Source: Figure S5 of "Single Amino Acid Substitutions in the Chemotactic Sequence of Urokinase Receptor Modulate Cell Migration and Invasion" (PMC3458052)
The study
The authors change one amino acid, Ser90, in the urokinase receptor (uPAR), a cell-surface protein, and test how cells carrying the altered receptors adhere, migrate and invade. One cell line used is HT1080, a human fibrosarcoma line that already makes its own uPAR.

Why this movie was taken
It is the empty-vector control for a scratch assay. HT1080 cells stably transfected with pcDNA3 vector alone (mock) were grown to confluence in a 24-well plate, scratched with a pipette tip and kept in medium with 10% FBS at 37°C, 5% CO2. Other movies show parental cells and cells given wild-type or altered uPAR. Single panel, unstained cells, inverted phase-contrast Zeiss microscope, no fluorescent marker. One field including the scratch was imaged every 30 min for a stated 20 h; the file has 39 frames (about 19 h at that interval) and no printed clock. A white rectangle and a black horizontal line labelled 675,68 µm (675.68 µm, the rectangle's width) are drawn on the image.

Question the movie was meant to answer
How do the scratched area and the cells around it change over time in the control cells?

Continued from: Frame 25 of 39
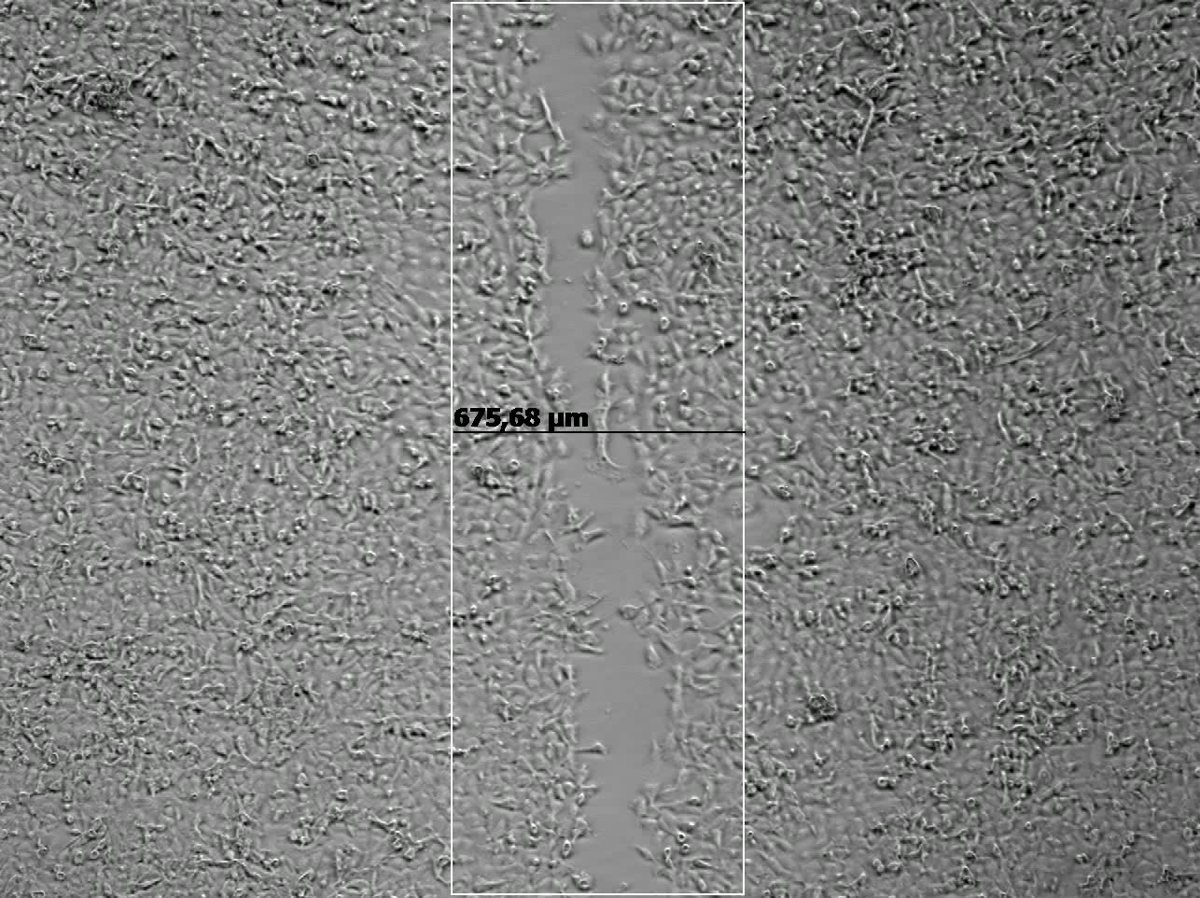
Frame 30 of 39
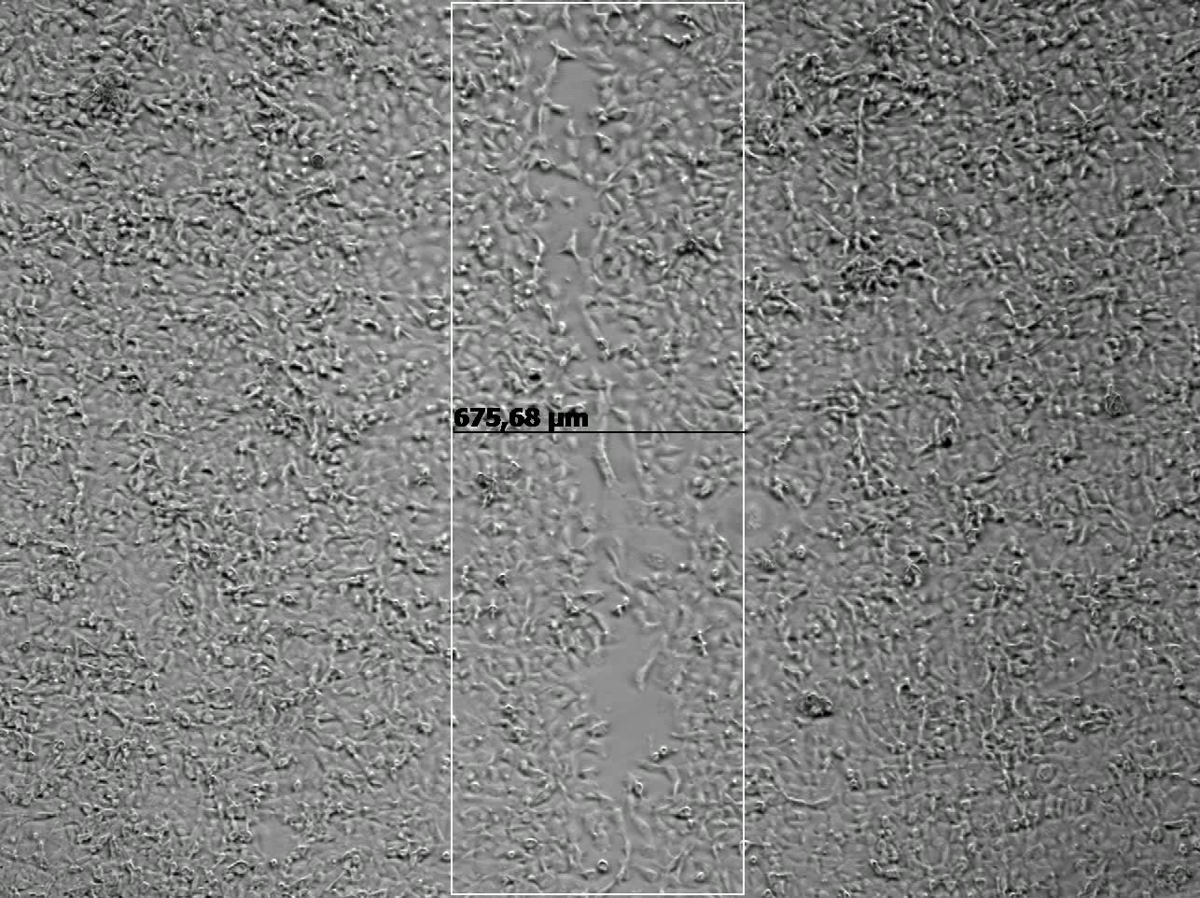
The HT1080 cells from the two sides meet from about 13.5 h, and the continuous gap breaks into separate pockets. Cells span it near the top, around mid-height and near the bottom. The stretch just below mid-height that had lagged is occupied partly by slender cells and partly by the inner giant flat cell, whose centre moves about 50 µm farther in. The largest pocket left, in the lower half, is still roughly 150-175 µm wide, so closure depends on where individual cells happen to go, with no contracting, purse-string-like margin.

In the upper gap, a rounded cell beside the right rim moves about 40 µm into the open space and then puts out several pointed processes. It probably re-adheres and protrudes in several directions before choosing one front. Other spindle cells lie along the gap, perhaps steered by neighbours on both sides.

In the lower gap, a cell that flattened at the front rounds up for about an hour and then splits into two, so division adds cells in the wound itself. Far from the wound, denser and thinner patches keep shifting without becoming more marked, so movement there remains general.

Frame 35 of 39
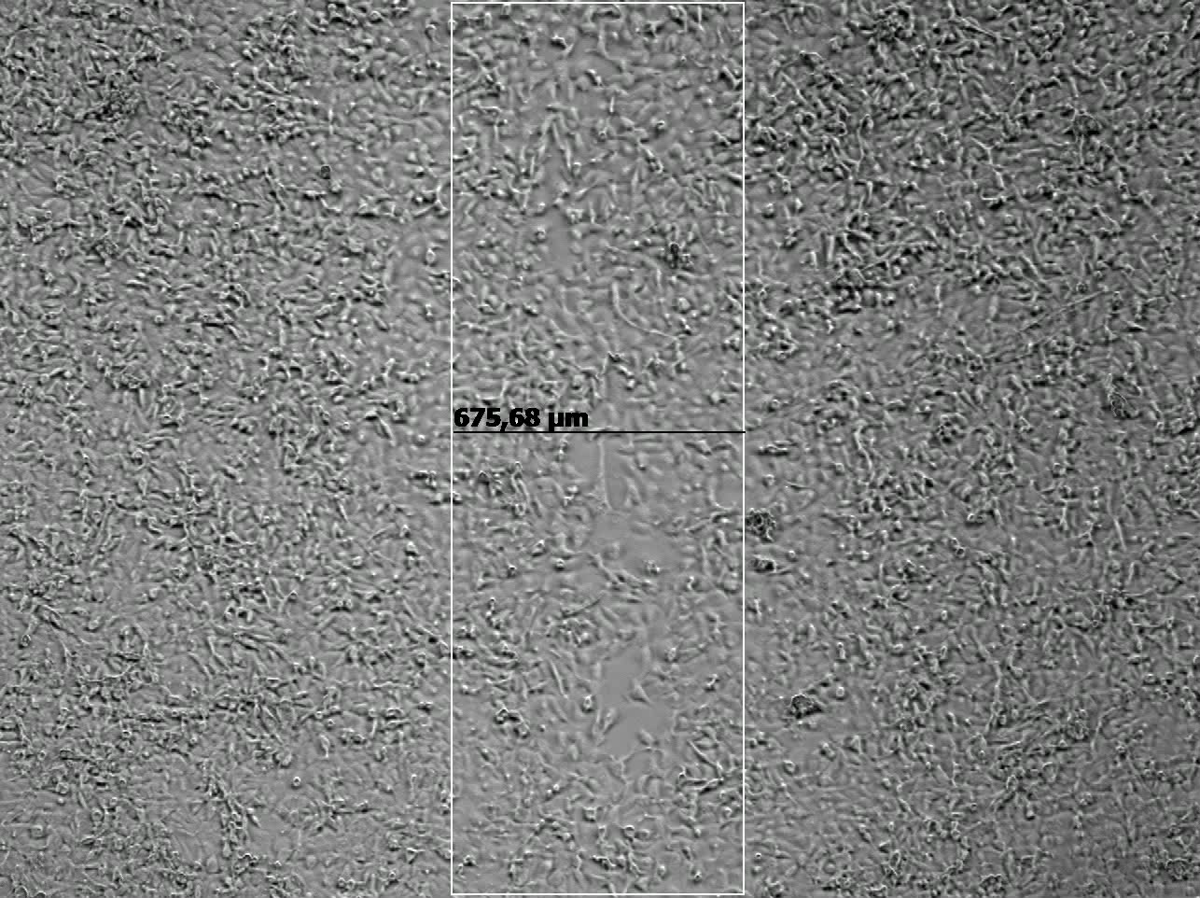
The HT1080 cells have almost sealed the upper wound, where cells from both sides now mingle and only a small bare patch remains. The cell with several pointed processes first draws out along the gap, then is lost among incoming neighbours, so it probably settled on one front. The largest lower pocket, about 150 µm wide before, is now split by entering cells into gaps roughly 70-120 µm wide.

Closure lags just below mid-height. There, the large granular cell that came from the left stays stretched along the gap and thins, perhaps because its adhesions hold at both ends. Protrusion in that direction adds little to closure. Next to it, the inner giant flat cell still covers an area that looks almost empty.

At the original right margin, the other giant flat cell pulls in its wide edge, rounds into a smooth sphere and, within about 2 h, becomes a dark, knobbly clump, while neighbours move into the space it leaves. Such rounding followed by blebbing probably means that it is dying, perhaps after a failed attempt at mitosis; nothing here marks death directly. Migration remains the clearest driver of closure, with divisions adding an uncounted share.

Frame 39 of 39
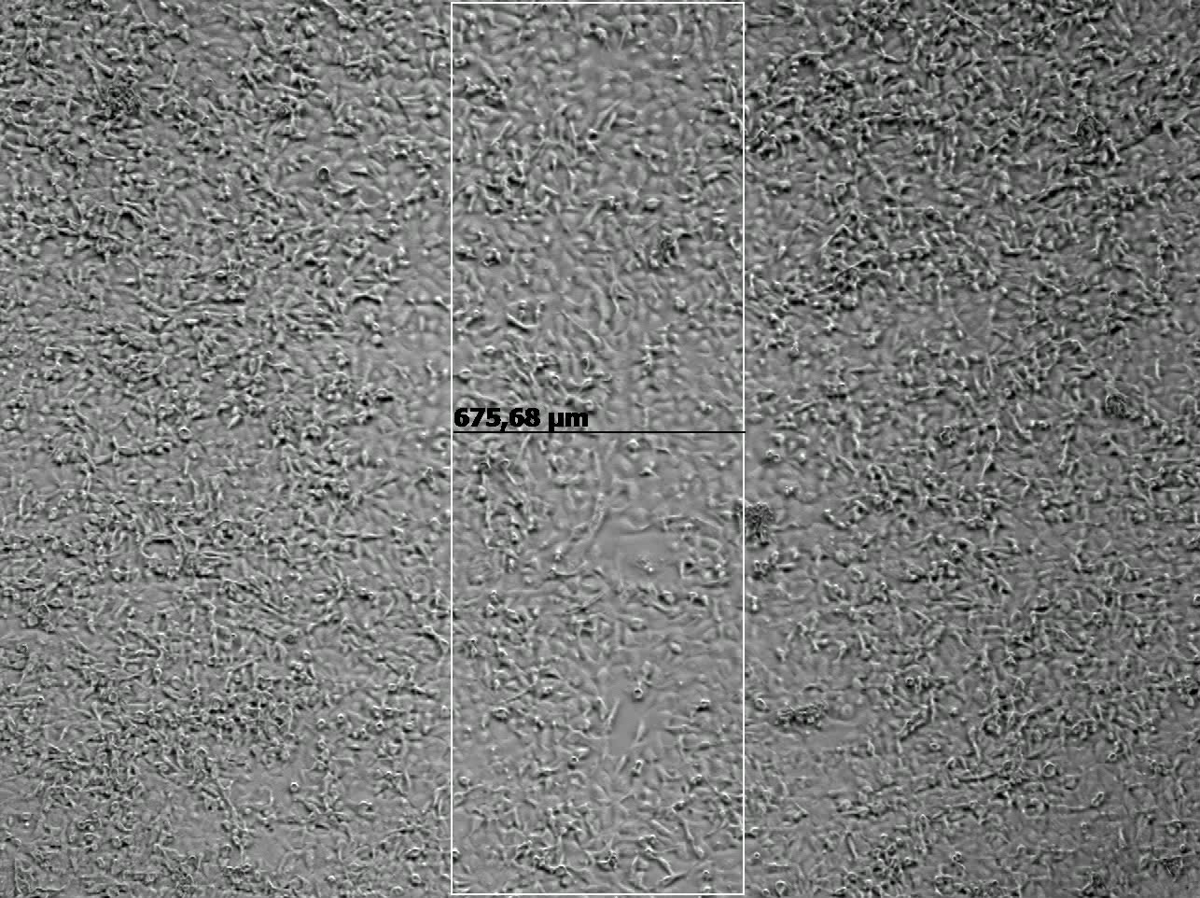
The HT1080 cells finish closing the upper wound and leave only small openings lower down. The last upper patch has filled with mingled cells. The lower gaps shrink to one main slit, roughly 70-85 µm wide. The smooth area just below mid-height persists, but its granular centre shows that it is mostly the inner giant flat cell, so that part of the wound is already covered. The very long granular cell beside it no longer keeps its straight course along the gap; its lower end bends and fans into a lamella, as if one end had let go.

Much of the refilled strip holds flatter, more loosely packed cells than the sheet beside it, and the thin zone reaches past the original left margin. This fits existing cells dispersing into the space, with the daughters seen earlier adding to them in a proportion not measured here. The dark clump at the right margin stays compact and knobbly, as expected if that giant cell has died.

Each rim covered roughly 250-300 µm before the sides met at about 13.5-14.5 h, averaging about 20 µm per hour. This is the baseline for vector-only cells with endogenous uPAR; only the companion movies can show what altered Ser90 changes.

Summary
HT1080 mock cells, with only their endogenous uPAR, refill the scratch mainly by individual mesenchymal crawling: actin pushes the front, integrins grip, and actomyosin retracts the rear. This machinery is known from other work; the unlabelled movie shows only its outcome. At 0 h the cells border a strip about 0.54-0.66 mm wide, wider in its lower half. Within the first half-hour, rim cells on all sides loosen and enter it, probably partly by respreading. From about 2 to 7 h, crawling at 20-25 µm per hour per rim narrows the upper gap to roughly 210-250 µm. Leaders change, and some cells pause or lie along the edge. Cells in the fringes also round up, split and respread as two, so division adds cells to the wound. From about 13.5 h, cells from both sides meet and divide the space into pockets. By 19 h, the upper wound is filled and a small slit remains below. Two giant flat cells sit near the right front: one crawls inward and covers part of the wound, the other rounds up and probably dies. The ragged front, with cells moving singly, argues against a purse-string or tightly coupled sheet.

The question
The scratched area shrinks from both sides almost to closure. It is about 0.54-0.66 mm wide in frame 1, clearly narrower by frame 5, about 210-330 µm in frame 15, broken into pockets in frame 30, and nearly filled in frame 39. Rim cells loosen, elongate and advance separately, while cells farther back rearrange and the refilled strip stays more loosely packed than much of the surrounding sheet. Parental HT1080 cells in the companion movie narrow their gap almost identically (mean about 530 to 86 µm by 12 h, against 545 to 88 µm here), so the vector alone has no obvious effect, judged from one field each. The movie answers the question clearly for this field. It answers only partly why closure occurs: both migration and division are visible, but their shares are not measured. It cannot show what uPAR or Ser90 contributes without the movies of altered receptors.

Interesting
1. Leading cells lose their lead, and others lie along the margin (frames 15-30); one large cell crosses from the left and then turns along the gap. Neighbour contact may repolarise them, as in contact inhibition of locomotion. I am confident of the behaviour and unsure of the cause. Tracking nuclei with a Rac reporter at 5 min intervals would test it.

2. Closure slows gradually before the sides touch: each rim gains about 22-27 µm per hour between frames 5 and 10, but about 12-17 between frames 20 and 25. The parental cells slow similarly. Fewer followers, opposing contacts or falling medium quality could explain this. Confidence is moderate, because the edges are ragged. Compare different scratch widths, refreshed medium and blocked proliferation, with counted nuclei.

3. Two giant flat cells, up to 150-200 µm across with a granular centre, look like bare patches (frames 20-39). They are probably polyploid or multinucleate. One moves with the front, whereas the other retracts, rounds and turns into a dark knobbly clump (frames 31-35), perhaps after failed mitosis. The sequence is clear; ploidy and death are guesses. A nuclear stain and a caspase or membrane-leak dye would test them, and would also stop such cells being scored as open wound.

